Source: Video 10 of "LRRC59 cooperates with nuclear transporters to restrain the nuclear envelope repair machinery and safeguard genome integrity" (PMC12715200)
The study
The authors look for proteins associated with repair of the nuclear envelope when it ruptures, in cultured human cells, and test what one of them, LRRC59 (a transmembrane protein of the endoplasmic reticulum and inner nuclear membrane), does at ruptures of main nuclei and of micronuclei (small extra nuclei formed from missegregated chromosomes).

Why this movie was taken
It compares micronuclei that rupture in control and LRRC59-depleted cells. Live RPE1 cells express LEMD2-APEX2-mCitrine (green), a tagged inner nuclear membrane protein; no other channel is shown. Micronuclei were induced with AZ3146. Left panel: non-targeting control siRNA (siCon). Right panel: siRNA against LRRC59 (siLRRC59 1). Spinning-disk confocal imaging, 60x objective, one frame every 5 min. The printed clock runs from -30 to 45 min, with micronuclear rupture set at 0 min. Scale bar 10 µm.

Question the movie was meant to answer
How does the LEMD2 signal at a micronucleus behave before and after rupture, and does it differ between control and LRRC59-depleted cells?

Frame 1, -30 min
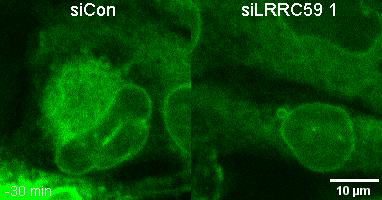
The nuclear envelope is keeping chromatin sealed off from cytoplasm in both conditions, and the micronuclei due to rupture show no sign of it yet. LEMD2 sits in the inner nuclear membrane, so LEMD2-mCitrine outlines each nucleus as a thin rim, while a weaker reticular cytoplasmic signal is probably tagged protein still in the ER, which is continuous with the envelope.

AZ3146 inhibits the checkpoint kinase MPS1, so cells divide with missegregated chromosomes that can build their own envelopes. In other work, such envelopes are often fragile and poorly repaired. When one breaks, BAF coats the exposed DNA and recruits LEM-domain proteins, including LEMD2, which with CHMP7 engages ESCRT-III to remodel and seal membrane. The experiment asks whether losing LRRC59 changes that LEMD2 response.

In the LRRC59-depleted cell, a micronucleus about 2 µm across abuts the main nucleus, its LEMD2 rim thin and without a bright patch. The control cell has several rounded, enveloped compartments pressed together beside a dense LEMD2-positive region, probably ER-rich cytoplasm. The small lower compartment may be the micronucleus, but a lobe of the main nucleus is possible; the bright internal line is probably a fold or apposed envelopes. A continuous rim suggests, but cannot prove, an intact barrier, since no soluble nuclear reporter is shown.

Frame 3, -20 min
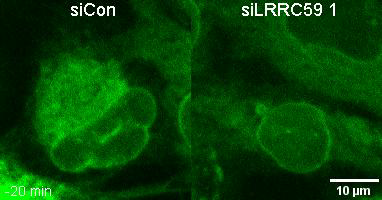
Neither cell has mounted a LEMD2 rupture response yet: the protein remains spread along the envelopes, with no lasting, intense patch on a micronucleus. That fits the clock, which is still 20 min before rupture, and suggests little chromatin is exposed to draw LEMD2 in.

The envelopes are nonetheless being moved and reshaped. In the LRRC59-depleted cell, the main nucleus shifts about 5 µm in 10 min and its micronucleus travels with it, so the two are probably tethered or carried by the same cytoskeletal forces. The micronucleus's hollow centre is less distinct now, but at this size a slight focus change could explain that.

In the control cell, the compartments shift against each other while keeping their rims, and the notches between them brighten only modestly and variably, probably where membranes overlap or curve. The internal line persists, supporting a stable fold or apposed envelopes rather than a brief repair focus.

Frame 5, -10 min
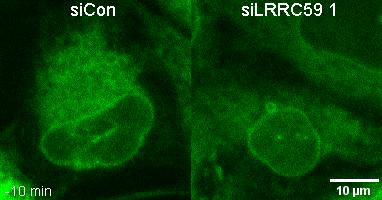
Neither envelope shows a rupture response yet. LEMD2 stays in thin rims, with no lasting, intense patch on a micronucleus, so there is still no sign of the chromatin exposure that would recruit it.

In the LRRC59-depleted cell, the micronucleus again resolves as a hollow ring, supporting a focus change as the cause of its earlier blurring. It has moved a few micrometres around the main nucleus, while the nuclear puncta, probably envelope invaginations seen end-on, do not clearly rotate with it. The micronucleus therefore probably slides along the nuclear surface, weakening the idea of a rigid tether.

In the control cell, the notches have largely smoothed out, leaving one elongated outline. The apparent compartments were therefore probably mostly lobes of a single folded nucleus, although overlapping envelopes remain possible and the micronucleus is still uncertain. The internal line persists as a fold would, and small bright spots along the lower edge probably mark leftover membrane folds.

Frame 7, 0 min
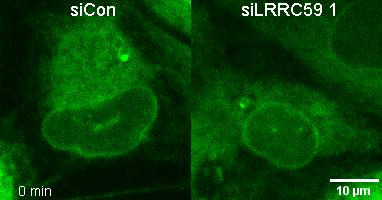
Both micronuclei now mount a local LEMD2 response, consistent with their envelopes having just ruptured. In the control cell, an intense LEMD2 cap about 1.5 µm wide marks one side of a small rim in the ER-rich cytoplasm. At -5 min a dimmer crescent already lay there beside a small hollow profile, so this micronucleus had probably begun to respond earlier. The LRRC59-depleted micronucleus also gains a one-sided focus, smaller and dimmer. It had pulled away from the main nucleus by -5 min, moving about 4 µm in 5 min before any focus was visible, so detachment precedes the visible response.

LEMD2 probably flows in from connected ER and envelope membrane and is captured where BAF coats exposed DNA, so the cap would mark the hole; BAF and DNA are not shown. The rest of each rim stays faint and the main nuclei gain no such cap, so recruitment is local. LRRC59 loss does not abolish it. The weaker focus could reflect poorer recruitment, focal plane or rupture timing.

The control micronucleus is about 7 µm from the main nucleus, so the lower compartment considered earlier was probably a lobe. A second faint loop lies about 2 µm from it, either a vesicle or another small envelope.

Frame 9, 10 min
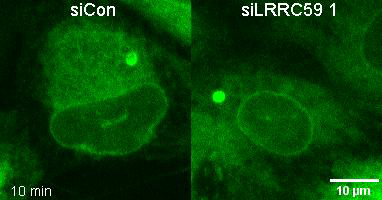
LEMD2 recruitment is spreading from a local rupture focus to the whole micronucleus in both cells, and the micronucleus fills sooner without LRRC59. By 5 min the LRRC59-depleted micronucleus has gone from a faint ring with a small focus to a solid, intense disc, which widens from about 2.2 to 2.6 µm and gains roughly a fifth more signal by 10 min. The control micronucleus is still hollow at 5 min, with LEMD2 extending around its rim, and by 10 min is mostly filled, brightest on the side where the cap began. Its overall signal climbs through the same interval, so what lags, by about 5 min, is the filling of its interior rather than recruitment itself.

LEMD2 is membrane-bound, so filling probably means ER or inner nuclear membrane is invading the exposed chromatin, or the envelope is collapsing onto it; at this size, out-of-focus rim could add to the effect. Such spread argues against quick resealing. LRRC59 may normally restrain LEMD2 spread, but this is one cell per condition and the centre of the depleted disc is saturated.

The weaker focus at 0 min therefore probably reflected an earlier stage, not poorer recruitment. The depleted micronucleus also moves further from its main nucleus, whose rim, like the control's, gains no comparable patch.

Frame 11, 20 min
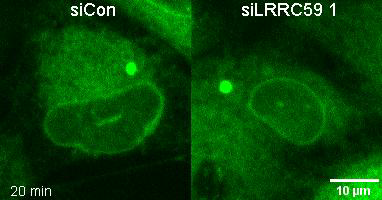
The control micronucleus has now filled as its partner did: LEMD2 has consolidated from a mottled disc at 10 min, through a compact two-lobed mass at 15 min, into a solid, intense oval at 20 min. Its visible signal, apart from a dip at 15 min, is no higher than at 10 min and its width is unchanged at about 2.4 µm, so LEMD2 seems mainly to even out inside the body, although saturation would hide further arrival. The lack of shrinkage gives no support to collapse onto condensing chromatin and favours membrane spreading through the interior; in other work, micronuclei that accumulate ESCRT-III are mostly infiltrated by ER (PMC6465242). Rotation or focus could contribute to the shape changes.

The LRRC59-depleted micronucleus stays a round, solid disc about 2.7 µm wide, with no clear gain in signal since 10 min. Both therefore reach a visible plateau at about the same time, and the clearest difference is how soon the interior fills. Neither micronucleus regains a thin rim, arguing against restoration of its normal envelope.

The main nuclei still lack a comparable focus. The control's lower edge thickens modestly on one side, probably through folding or tilt, and its micronucleus has come nearer, to just under 4 µm from the main rim. The depleted nucleus becomes indented and moves about 4 µm, and its micronucleus follows only partly, suggesting loose coupling.

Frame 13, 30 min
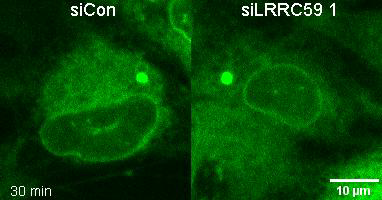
Both ruptured micronuclei now hold LEMD2 in a stable state, with neither visible loss of the signal nor return to a thin rim. The control micronucleus stays a compact, slightly oval body of about 2.6 by 2.1 µm, a little narrower than the rounder depleted disc, so its rapid consolidation has largely ended. Membrane and chromatin have probably settled into a compact mass, with LEMD2 retained by continued binding to BAF-coated DNA. Ten more minutes without a restored rim further weakens the case for normal repair, but saturation would hide slow gain, loss or any remaining difference between conditions.

A faint loop stays within about 3 µm of the control body at 25 and 30 min, as one did just after rupture. Lasting proximity suggests a bleb, a remnant of micronuclear envelope or a second small envelope travelling with it, although ER around a vesicle remains possible.

The main nuclei remain free of comparable foci. The control's thickened lower edge becomes more even, favouring folding or tilt over a local rupture. The gap between the depleted nucleus and its micronucleus shortens by about 1.5 µm, again suggesting loose coupling.

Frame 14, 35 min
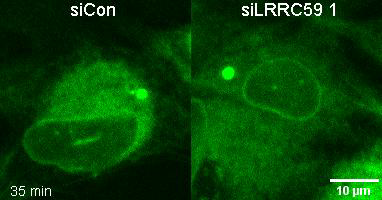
The depleted micronucleus keeps its LEMD2 as an unchanged solid disc, while the control one, still intensely labelled, now carries a LEMD2-rich bead just under 1 µm wide, nearly 2 µm from the centre of the mass and joined to it by a short neck. The faint loop has travelled with the micronucleus, and the bead lies on its edge, much as the first caps lay on one side of a faint rim. The loop could therefore be a second small micronucleus beginning its own rupture response. Alternatively the bead is a membrane tubule, chromatin drawn out with LEMD2 bound, or a fragment rotating into focus; with no DNA or rupture marker these cannot be separated. The control's "stable state" was therefore too strong for its shape, though its retention of LEMD2 holds.

The control cell is also reshaping: its main nucleus and micronucleus shift several micrometres, and the ER-rich cytoplasm becomes narrower and denser and wraps around one end of the nucleus, probably as the cell retracts. That could stretch or turn the micronucleus. The internal line of the main nucleus straightens, as a fold would under changing load or tilt. Neither main nucleus gains a rupture-like focus.

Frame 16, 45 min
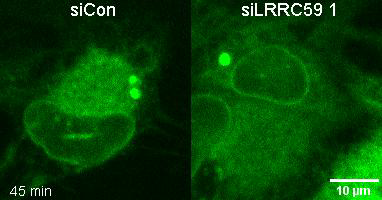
The LEMD2-rich mass in the control cell now appears as two bodies, while both conditions still retain LEMD2 45 min after rupture. At 40 min the bead has nearly faded and the remaining body is elongated and dimmer, probably partly out of focus. At 45 min two intense discs, about 2.0 and 1.6 µm wide, lie nearly 3 µm apart, centre to centre. The micronuclear chromatin may have split, but the larger disc alone holds nearly as much visible signal as the single body did at 30 min, and together they hold about half as much again. That favours a second lobe or a second, later-ruptured micronucleus coming into view, although saturation could have hidden signal in the single body. The small loop that accompanied the micronucleus is no longer distinct.

The control's ER-rich cytoplasm keeps compacting and its main nucleus becomes indented on that side, probably under cytoskeletal load, which could also turn or pull apart the micronucleus. A faint, much larger ring, about 5-6 µm across, appears just beyond the compacted cytoplasm; it could be a bleb of the retracting cell.

The depleted micronucleus remains a solid disc and moves with its main nucleus, closing most of the gap between them. Neither main nucleus gains a rupture-like focus. In this pair, LRRC59 loss mainly accompanies a faster filling of the micronucleus, not a difference in whether LEMD2 stays.

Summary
The inner nuclear membrane protein LEMD2 outlines sealed nuclei and concentrates where a micronuclear envelope fails. From -30 to -10 min, the LRRC59-depleted micronucleus had a thin LEMD2 rim and moved around its main nucleus; by -5 min it had pulled away. The control micronucleus was not clearly identifiable until -5 min, when a modest LEMD2 crescent lay beside a small hollow profile; the control nucleus was lobed. At 0 min, each micronucleus carried a one-sided focus, larger and brighter in the control. In other work, BAF on exposed DNA recruits LEM-domain proteins and membrane (PMC8909658), and LEMD2 with CHMP7 recruits ESCRT-III; probably the same happens here, with LEMD2 arriving through connected ER and envelope membrane. By 5 min LEMD2 filled the depleted micronucleus as an intense disc. The control was still hollow then, mostly filled at 10 min, two-lobed at 15 min and solid at 20 min. Neither shrank, so membrane invasion explains the filling better than collapse. Both kept LEMD2 to 45 min without regaining a thin rim, which argues against normal repair. The control signal finally appeared as two bodies, while neither main nucleus gained a comparable focus.

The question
Partly answered. The -30 and -10 min frames show a thin LEMD2 rim before rupture in the depleted micronucleus; a clear control baseline is missing. At 0 min LEMD2 forms a local focus in both, then spreads across the micronucleus and stays to 45 min. In both, the visible total stops rising by about 10 min. The clearest difference is how soon the interior fills: the depleted micronucleus is solid by 5 min, while the control reaches a similar fill at about 10 min and is uniformly solid by 20 min. This fits LRRC59 slowing or limiting LEMD2 spread. However, the lag is only one to a few frames, there is one cell per condition, the control may have begun responding before the printed 0 min, micronuclear size and hole size may differ, and saturation hides final amounts. No marker here shows rupture, DNA or repair independently. For comparison, in the paper's movie of ruptured main nuclei, the control focus fades within about 40 min and the depleted one lasts well beyond an hour; here even the control micronucleus shows no such loss.

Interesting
1. The control LEMD2 mass, two-lobed at 15 min and joined to a small bead at 35 min, becomes two discs at 45 min. A faint loop accompanies it from 0 to 35 min, and the bead lies on the loop's edge. The two discs together hold about half as much again as the single body did, so a second micronucleus rupturing later, or a lobe turning into focus, is more likely than fragmentation. Confidence is low, partly because of saturation; z-stacks with labelled H2B and a centromere marker would tell.

2. The depleted micronucleus abuts its main nucleus until -10 min, is detached at -5 min before any LEMD2 focus is visible, lies nearly 6 µm from the main rim (centre to rim) at 15 to 25 min, then nears it again by 45 min. Pulling forces might therefore contribute to rupture, although an earlier, unseen rupture is possible. The control micronucleus instead comes closer, from about 7 to under 4 µm by 20 min, so rupture does not generally drive separation. Tracking many micronuclei with a soluble nuclear reporter, with and without microtubule or actin inhibitors, would test the order.

3. A LEMD2-positive line persists inside the control nucleus throughout, despite reshaping. It is probably a stable envelope fold (moderate confidence). Lamin and nuclear-pore staining in 3D, or electron microscopy using the APEX2 tag, would test this.

